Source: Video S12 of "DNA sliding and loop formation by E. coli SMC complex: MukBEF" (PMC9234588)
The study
The author uses purified proteins and TIRF microscopy, with no cells, to test how MukB, its partners MukE and MukF, and ATP act on DNA. Here 48.5 kbp lambda DNA molecules are tethered at both ends to a PEG-coated coverslip, and buffer can be flowed across them from a perpendicular direction.

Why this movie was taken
MukB EQ is a mutant that binds ATP but cannot hydrolyse it. It is combined with MukE, ATP-Mg2+ and MonoMukF, a truncated MukF that is monomeric in solution, to test the role of MukF dimerization. The buffer contains 150 mM NaCl and flow applies about 1 pN. Left panel, labelled DNA channel: DNA stained with Sytox orange. Right panel, labelled Cy5-MukB EQ: MukB EQ carrying the dye Cy5 at its hinge. Both are shown in greyscale and appear to be the same field in two emission channels. No clock or scale bar is visible; the frame interval is not given. The MonoMukF condition is taken from the text, not from a label in the frames.

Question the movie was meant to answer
With monomeric MukF, how does MukB EQ behave on DNA under flow, and what shape does the DNA take?

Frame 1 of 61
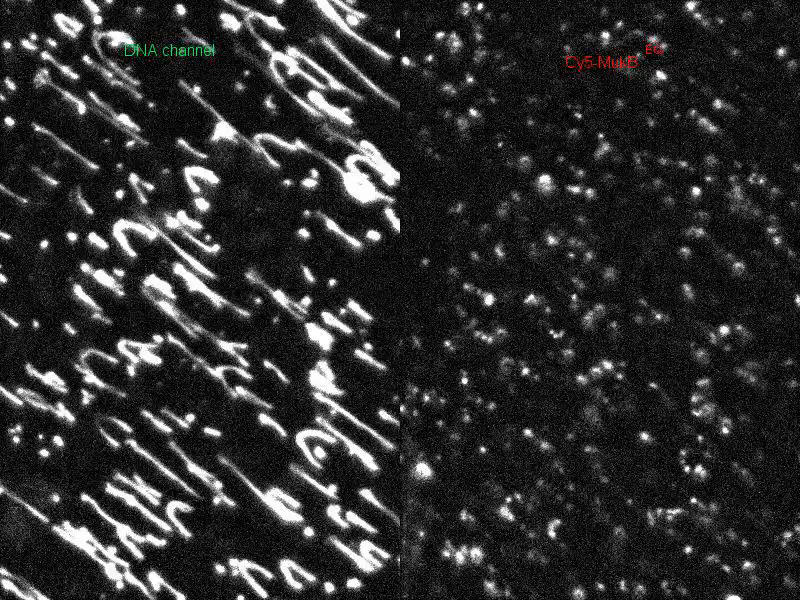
This is a purified, cell-free version of the machinery that organises the *E. coli* chromosome. MukB is a long coiled-coil dimer with a hinge at one end and ATPase heads at the other. The kleisin MukF joins the heads and recruits MukE. From other work, ATP binding brings the heads together, hydrolysis lets MukBEF turn over on DNA, and dimeric MukF pairs two MukB dimers (PMC6765140). Here the EQ mutation blocks hydrolysis and MonoMukF should prevent that pairing, so the experiment asks whether single complexes can still hold DNA and alter its shape.

The DNA already seems to be under flow: many molecules bow into U or V shapes whose closed ends point the same way, as expected when drag pushes the slack between two tethers downstream. Others form Y shapes, a single stem splitting into two arms toward the presumed tethers. MukB bridging could bring two arms together like this, although neighbouring or crossing molecules could look similar. Straight single strands could be zipped loops or DNA that has lost a tether.

Cy5-MukB EQ binds the DNA in discrete puncta rather than coating it. The two panels are offset from each other; once that offset is allowed for, about 80% of the puncta fall on DNA, where chance would put about 28%. A minority, including a very bright one near the top, have no DNA beneath them and are probably stuck to the surface.

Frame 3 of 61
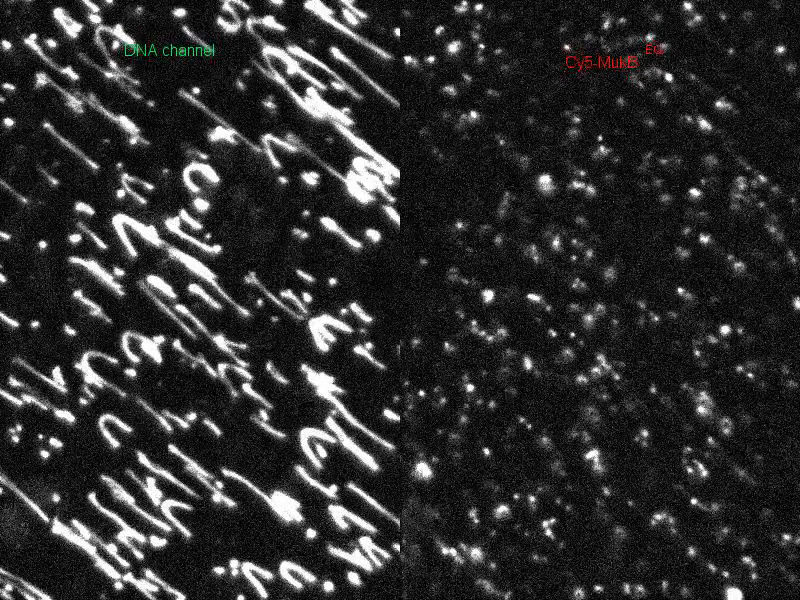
The tethered DNA stays flexible under flow: its contours change from frame to frame, while most molecules keep their downstream-pointing bends. One compact mass near the right of the DNA field opens into a bend with several splayed limbs, and a faint, blurred loop lower down becomes a clear U. Thermal motion and flow drag can explain both, so neither shows MukB letting go of DNA. They do show that at least some arms are not locked together along their length. This weakens my earlier reading of the Y shapes as bridging, since a single snapshot can catch arms, or neighbouring molecules, passing close together.

Most Cy5-MukB EQ puncta shift because the DNA under them shifts: with the panels registered, about four in five still lie on DNA in its new shape. They are therefore bound and carried along, although dye blinking and exchange with solution could add to the changes. The large bright spot near the top stays put with no DNA beneath it, as surface-stuck protein would. There is no clear net compaction of the DNA yet.

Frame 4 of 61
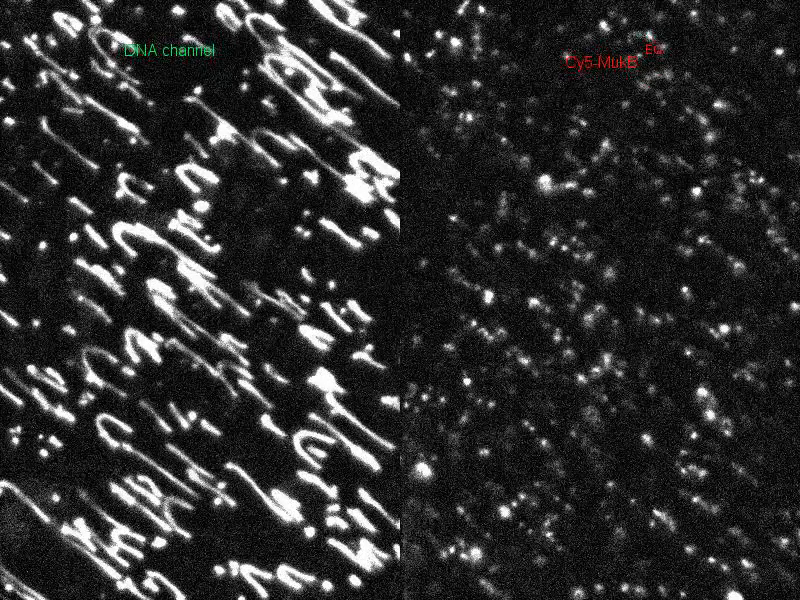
The DNA arms keep opening and closing under flow, so nothing here looks like stable bridging. The molecule near the right that splayed into several limbs in the last frame has drawn back into a narrow, closed-ended loop. That reversal favours fluctuation of slack DNA, perhaps with overlapping neighbours, over a MukB bridge forming or breaking. Below it, a wide U keeps its arms apart, and another U toward the lower left also stays open. At least in these molecules, any bound MukB EQ has not zipped the arms together, as might be expected if MonoMukF cannot pair complexes, though there is no wild-type MukF comparison here.

Cy5-MukB EQ puncta line up in short rows because they sit along DNA contours. The row beside the bright, stationary spot follows the rounded crest of a U-shaped loop, whose arms stay apart. Several complexes can therefore sit at a bend without closing it. The DNA shows no lasting compaction.

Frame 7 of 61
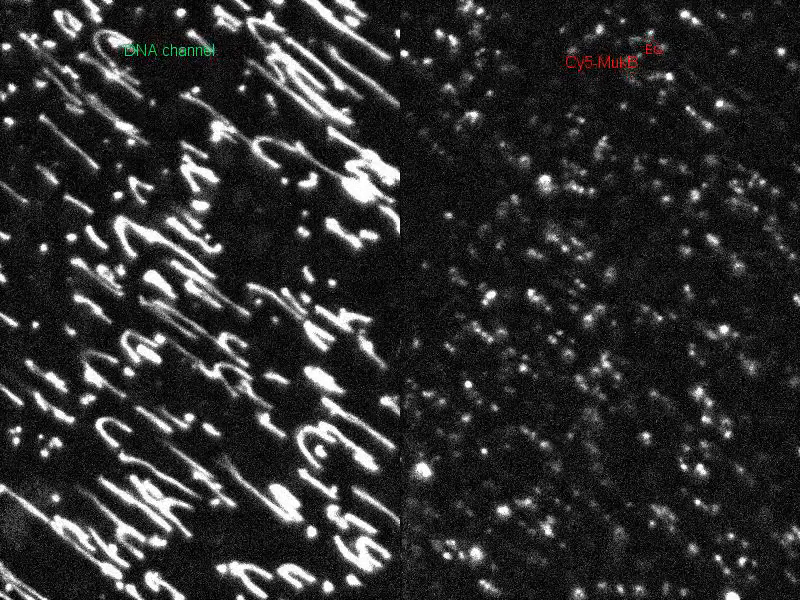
The DNA is still fluctuating about its tethers without compacting, but these frames separate two kinds of fork. Near the middle of the DNA field, a molecule that narrowed into a Y reopens into a rounded loop, and the one just below it also opens out. Those forks were therefore probably slack arms brushing together. The downstream ends blur and swing more than the anchored ends, as expected for thermal motion of slack DNA in flow, and the open U toward the lower left never zips.

One Y among the crowded molecules at lower left behaves differently: its junction stays in nearly the same place while its arms shift. My recent doubts about bridging should not extend to this fork. MukB EQ holding two segments together could explain it, perhaps even without MukF dimerization, but overlapping neighbours could too.

Cy5-MukB EQ stays mostly on the DNA and moves with it. Two nearly parallel strands above the central forks each carry a punctum that swings with its own strand, so the protein holds on as the DNA moves. There is no clear net accumulation.

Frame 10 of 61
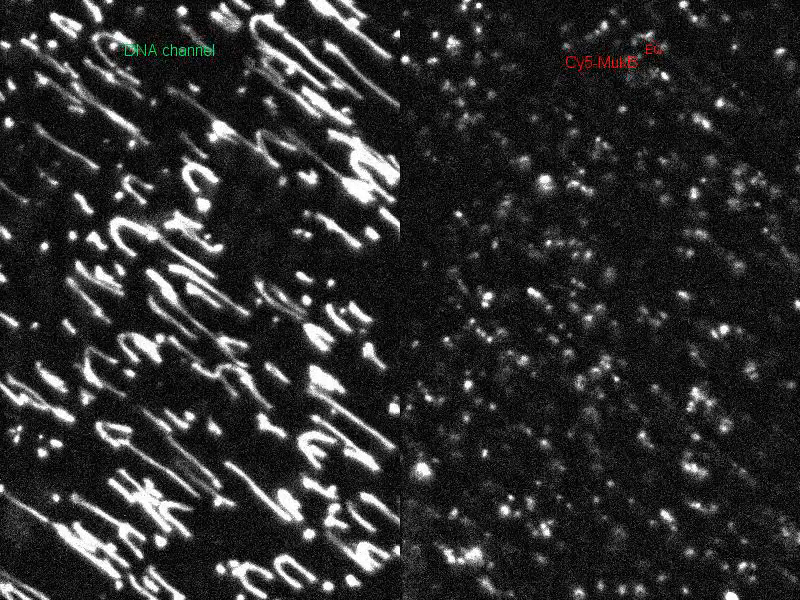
The slack DNA keeps fluctuating under flow, and one fork now stands out from its neighbours by surviving that motion. At the lower left, a Y keeps its single stem and its junction while the stem sways. The fork beside it opens into a rounded U, then narrows to a fork again. Thermal motion and drag explain the reversible fork. A lasting junction could be MukB EQ clamping two segments, possibly without MukF dimerization, but crowding still allows an overlap. The clearest Cy5-MukB EQ punctum on this Y rides at the swinging downstream tip of the stem, with nothing comparable at the junction where a clamp would be expected.

My note that the lower-left U never zips needs tempering: its arms have drawn together into a narrow loop, without forming a long stem. Meanwhile, a narrow molecule in the upper middle opens into a clean U, so there is no shared drift toward closure or compaction.

Elsewhere Cy5-MukB EQ puncta follow the DNA, with no obvious build-up.

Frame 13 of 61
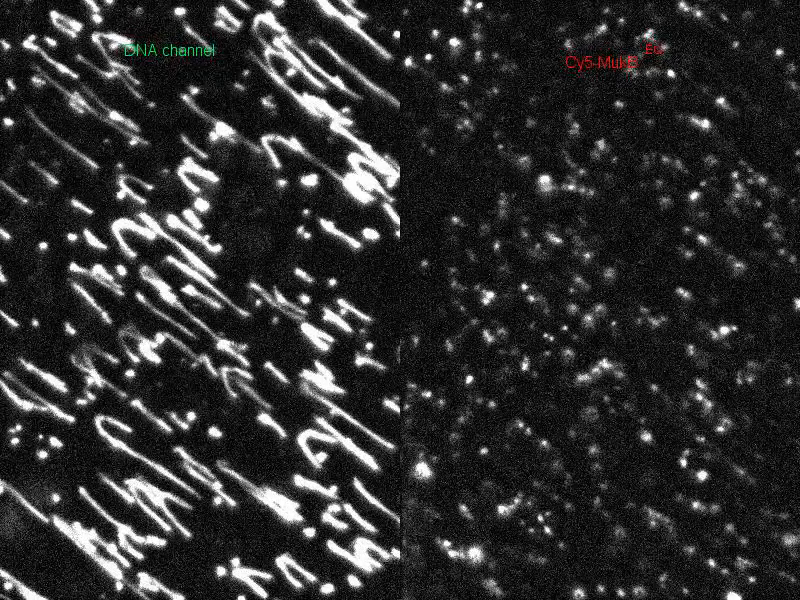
The DNA keeps fluctuating about its tethers, and one apparent fork now comes apart. In the middle of the field, a crooked molecule with a straight stem briefly becomes an arrowhead at frame 12, with a dark gap between it and the end of the stem. It then reopens into a rounded loop with separated arms while the stem stays beside it as its own strand. Two neighbouring DNAs touching explain this better than joined arms. At lower left, the reversible fork spreads into a rounded U and then stretches into a narrow V, as thermal motion and drag would produce. The Y just beside it keeps its stem, although the stem dims and shifts, so a local MukB EQ clamp there remains possible but unproven.

A bright, compact DNA mass toward the lower right elongates and blurs, so it looks like flexible slack rather than stably condensed DNA.

Cy5-MukB EQ marks the central stem at one nearly fixed point short of the gap, with no bright punctum in the gap itself. Other puncta ride on open loops, so binding alone need not zip the arms.

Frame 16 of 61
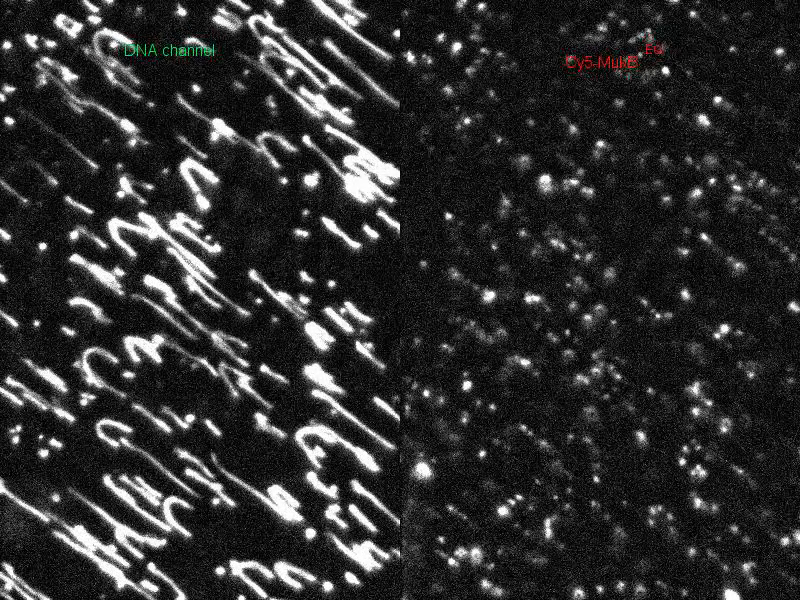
The DNA is still fluctuating under flow, and that motion now separates structures I had read as one. The lower-left U with one very long arm detaches into a short hook and a separate strand below it, then the two nearly meet again. They are probably neighbouring molecules overlapping, so some of my readings of U-to-V changes there may have mixed two DNAs. The crowded fork just below also spreads into parallel limbs and an open arch, so it too was an overlap. The Y lower still keeps its stem and junction and remains the only fork here that has not parted.

Two forks in the middle of the field also show a downstream stem, but the lower one parts again at frame 14, when its stem stops short of the loop across a dark gap. Paired duplexes should make a stem brighter than either arm, yet both stems look thin and dim, which also favours single neighbouring strands.

Cy5-MukB EQ rides on many of these shapes. One punctum sits on the bend of the lower-left hook, whose two arms remain free, and others cover the crest of the open arch below. The compact mass at lower right opens into a narrow loop, confirming that it is not condensed.

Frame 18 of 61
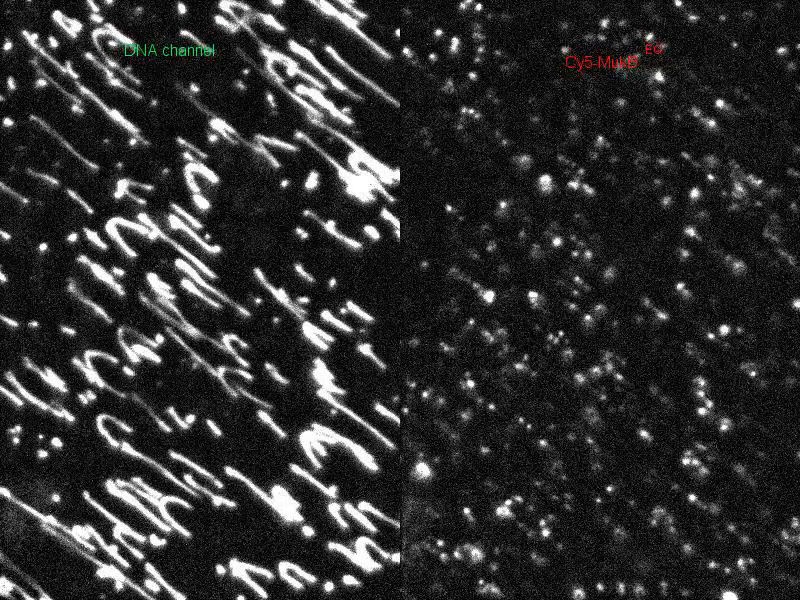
The DNA keeps fluctuating in flow without compacting, and the two central forks still look weak as bridges. Both show a fork with a stem at first, then their junctions round into small, open-armed arches. Beside the lower arch a straight strand runs on past the supposed junction, as expected if a loop and a neighbouring DNA overlap. The upper stem still reaches its loop, so a small MukB EQ clamp there is possible, but a tight zip of the arms is not.

At lower left, the short hook touches the strand below it, then separates again, which supports two molecules rather than one bridged DNA. The broad bright loop at lower right seems to gain an inner limb, as a compact, separately anchored DNA inside it leans against it.

The Cy5-MukB EQ pattern reshuffles along with the DNA, so the rows and clusters that come and go mainly report DNA changing shape under bound protein. The compact DNA inside the lower-right loop is especially rich in Cy5-MukB EQ, and the enclosing loop carries puncta on its bend yet stays open.

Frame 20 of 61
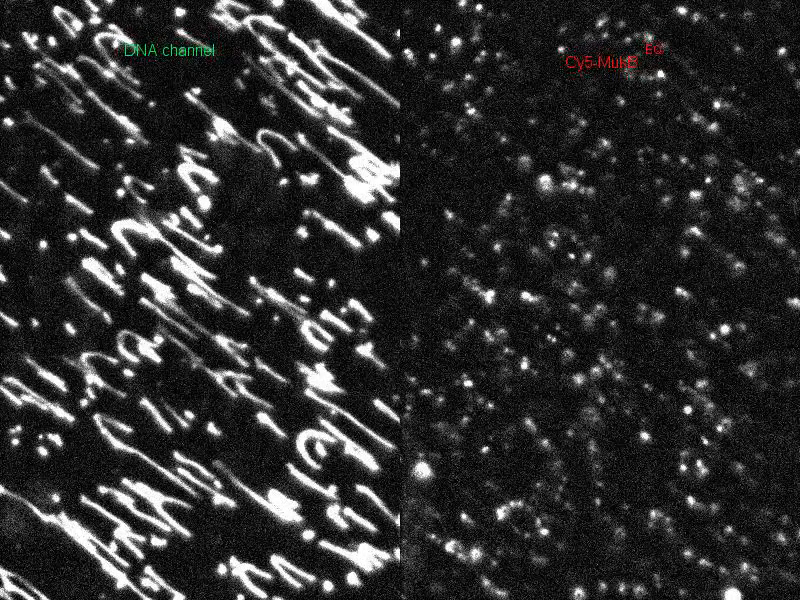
The DNA remains mobile, but the central forks show that some junctions recur. Both arches narrow again into Y shapes at nearly the same sites, the lower fork on a thin downstream strand and the upper one beside two closely parallel strands. A local MukB EQ clamp could let the arms splay and close around one point. Two molecules repeatedly overlapping, with their tethers fixed, would look the same, and the lower fork has already parted from its strand and met it again, which favours overlap.

At lower right, the broad loop breaks into ragged limbs and then resolves into a rounded loop apart from a straight neighbour, again favouring overlap over bridging. An upper-middle V also opens into a U. The lower-left hook now runs continuously into the strand below, so whether these are one molecule or two remains open.

Cy5-MukB EQ puncta at lower left lie on the crest of the crowded fork and on the DNA beside it, following their bends. About four in five puncta remain on DNA and their number is unchanged, so binding is neither building up nor falling.

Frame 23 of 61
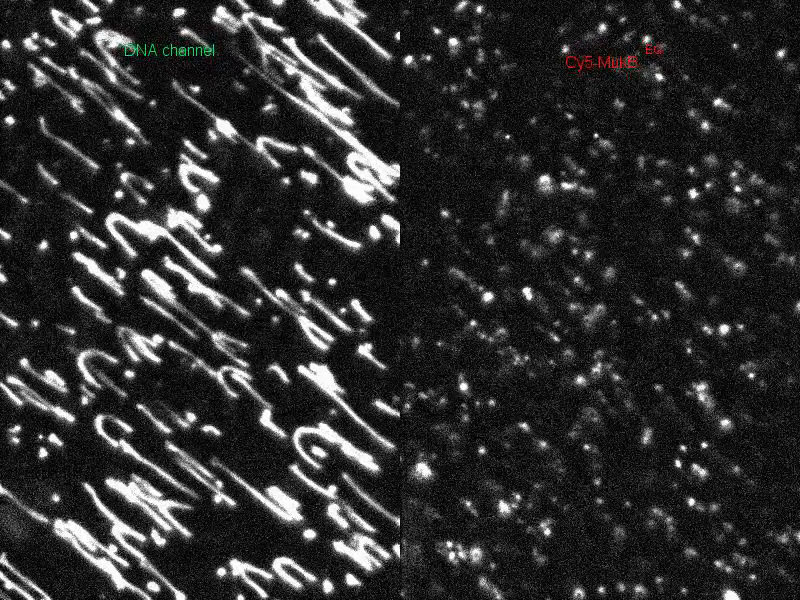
The DNA keeps fluctuating without compacting, and the two central forks again re-form after opening. In both, the arms round into arches, close and splay again, yet a thin stem keeps returning at nearly the same place. The stem leaves the closed end and points downstream. Arms joined near the tip of a flow-pulled loop would look like this, as would a MukB EQ clamp at one point. A separate strand anchored beside each loop would also return to the same contact, and fits the lower fork's earlier separations better.

Toward the right, that alternative is easy to picture: a rounded loop narrows and lines up with a strand beside it, giving a new Y-like outline. At lower left, the hook becomes a separate U, so the strand below it is probably a neighbour.

Cy5-MukB EQ stays at particular points on moving molecules. A large, bright U toward the upper left keeps a punctum on its bend as it flexes, and the lower-left hook does the same. The complexes seem to hold their places on the DNA for many frames without drawing the arms together.

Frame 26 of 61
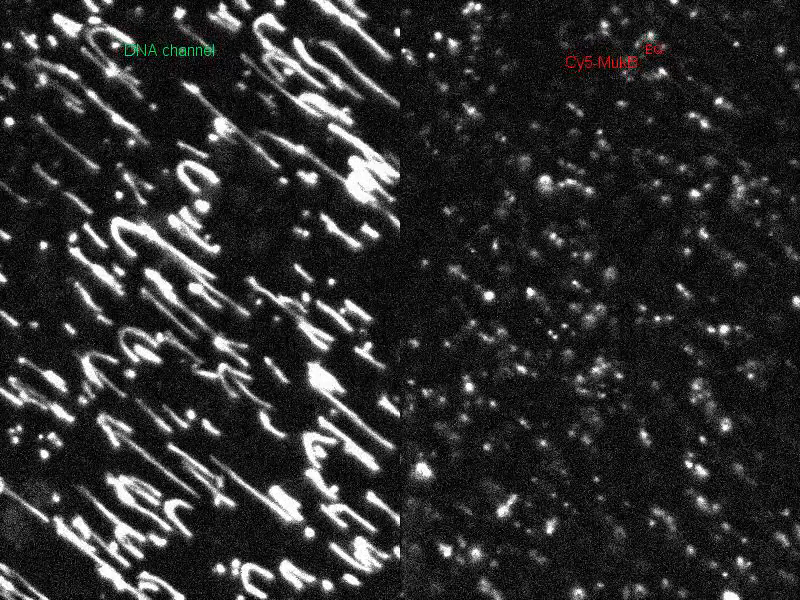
The slack DNA keeps fluctuating, and the lower central fork shows how freely its stem moves. Its arch blurs and breaks up, then a fork re-forms at nearly the same place, but the stem is now a short piece swung sideways, with a kink where it meets the strand beyond. A slack neighbouring strand held beside the loop could swing like this, as could a flexible tail of joined DNA. Cy5-MukB EQ marks the tail near the kink and one of the loop's arms, so protein is bound on both sides of this contact, but that does not show it holding them together.

Elsewhere, closure is quickly reversed or newly formed. A U at left becomes pointed, reopens, then points again. An upper-middle molecule spreads into a wide U, then its closed end fades while its two arms remain visible and well apart. The crest has probably lifted out of the TIRF layer, so this is not zipping. Other molecules round into open arches, so compaction is still absent, as is any build-up of Cy5-MukB EQ.

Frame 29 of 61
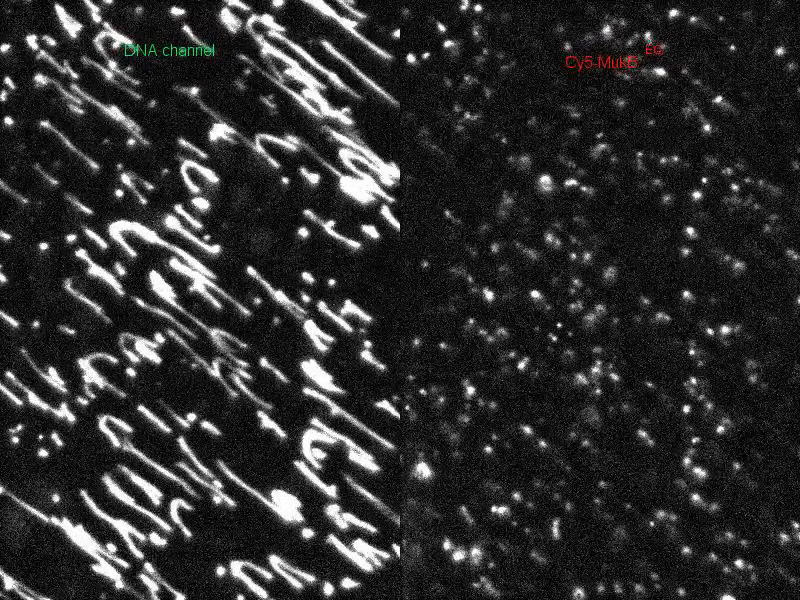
The slack DNA keeps rearranging in flow, and the lower central fork parts and meets again. At frame 27 its stem stops short of the rounded-off loop across a dark gap with little Cy5-MukB EQ signal in it. The stem then straightens and touches the loop once more, at nearly the same place. A neighbouring strand held beside the loop fits this better than DNA arms joined by MukB EQ, although release and rebinding of a clamp is not excluded. The upper fork rounds into an arch on a stem that leads to a bright, narrow mass farther downstream. This stem could therefore be that molecule's trailing arm rather than paired DNA.

Closure elsewhere reverses: the upper-middle loop regains its closed end, the pointed U at left rounds, and a dense tangle at lower left resolves into parallel strands. One loop in that tangle stands free as an open U at frame 29 with Cy5-MukB EQ covering its crest, a direct case of bound protein that leaves the arms apart.

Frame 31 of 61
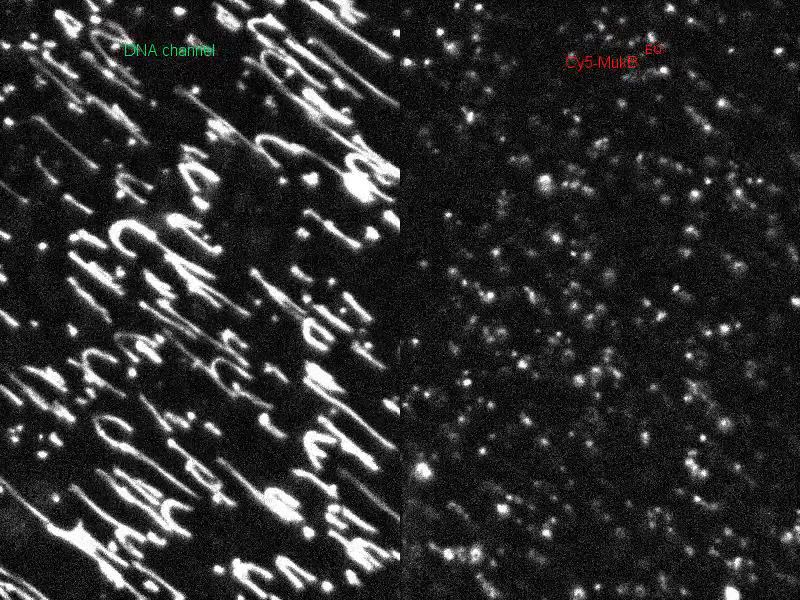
The slack DNA keeps flexing without compacting, and the two central forks behave differently. The lower one narrows to a tight arch and then opens into a broad, round one, yet its stem still meets the arch at nearly the same place. A single MukB EQ contact that leaves the arms free could do this, as could a neighbour lying behind the loop, and its earlier partings favour the neighbour. The upper fork shrinks to a small hook, and its supposed stem seems to run on past it, so overlap is likely there too. The bright mass downstream opens into its own U, while that stem appears to start separately beside it, so it is probably not that molecule's trailing arm, as I suggested.

Two compact masses toward the right also open into loops, so they were folded slack rather than condensed DNA. Cy5-MukB EQ forms short rows along the DNA direction because its puncta sit on those strands. The signal on DNA is now slightly below its starting level while DNA staining is not, so bleaching or slow loss may have begun.

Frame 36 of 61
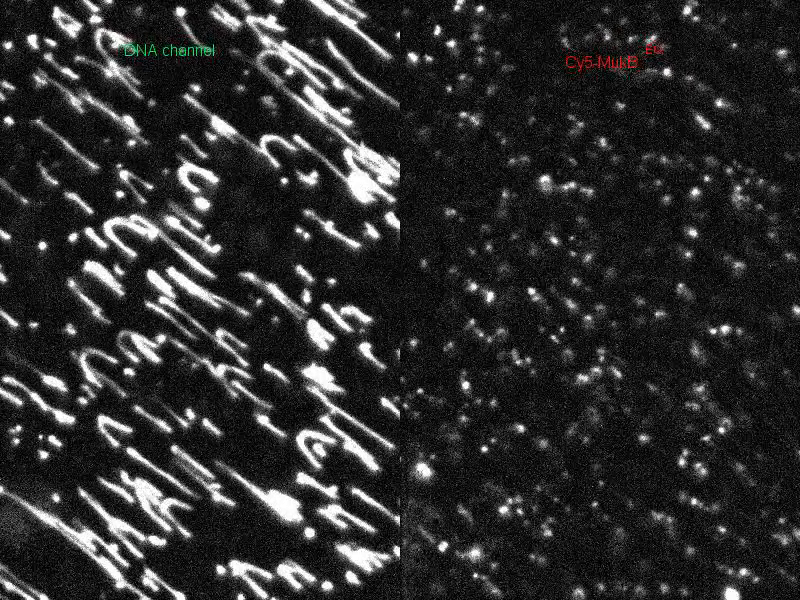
The slack DNA keeps fluctuating without compacting, and both central forks now look mostly like overlap. The lower one closes to a narrow Y, splays its arms and narrows again, while its thin tail bends and then straightens downstream from nearly the same junction. MukB EQ holding the arms near the loop tip would fit these frames. At frame 35, however, the tail shows its own end downstream, apart from the folded molecule beyond, so it can be a separate strand that touches the loop. The upper fork becomes a plain U with a rounded closed end, and its former stem now looks like part of two separate parallel strands, so I would drop it as a bridging candidate.

Contact elsewhere reverses. The loop toward the lower right gives a zigzag outline as the compact DNA inside it stretches against it, then stands clear again. The lower-left hook rejoins the strand below it, then separates, as neighbours would.

Cy5-MukB EQ shows no build-up. The short row beside the brightest surface-stuck spot persists across the general DNA direction because it lies along the crest of a U-shaped loop. That loop stays open with several complexes apparently on its bend.

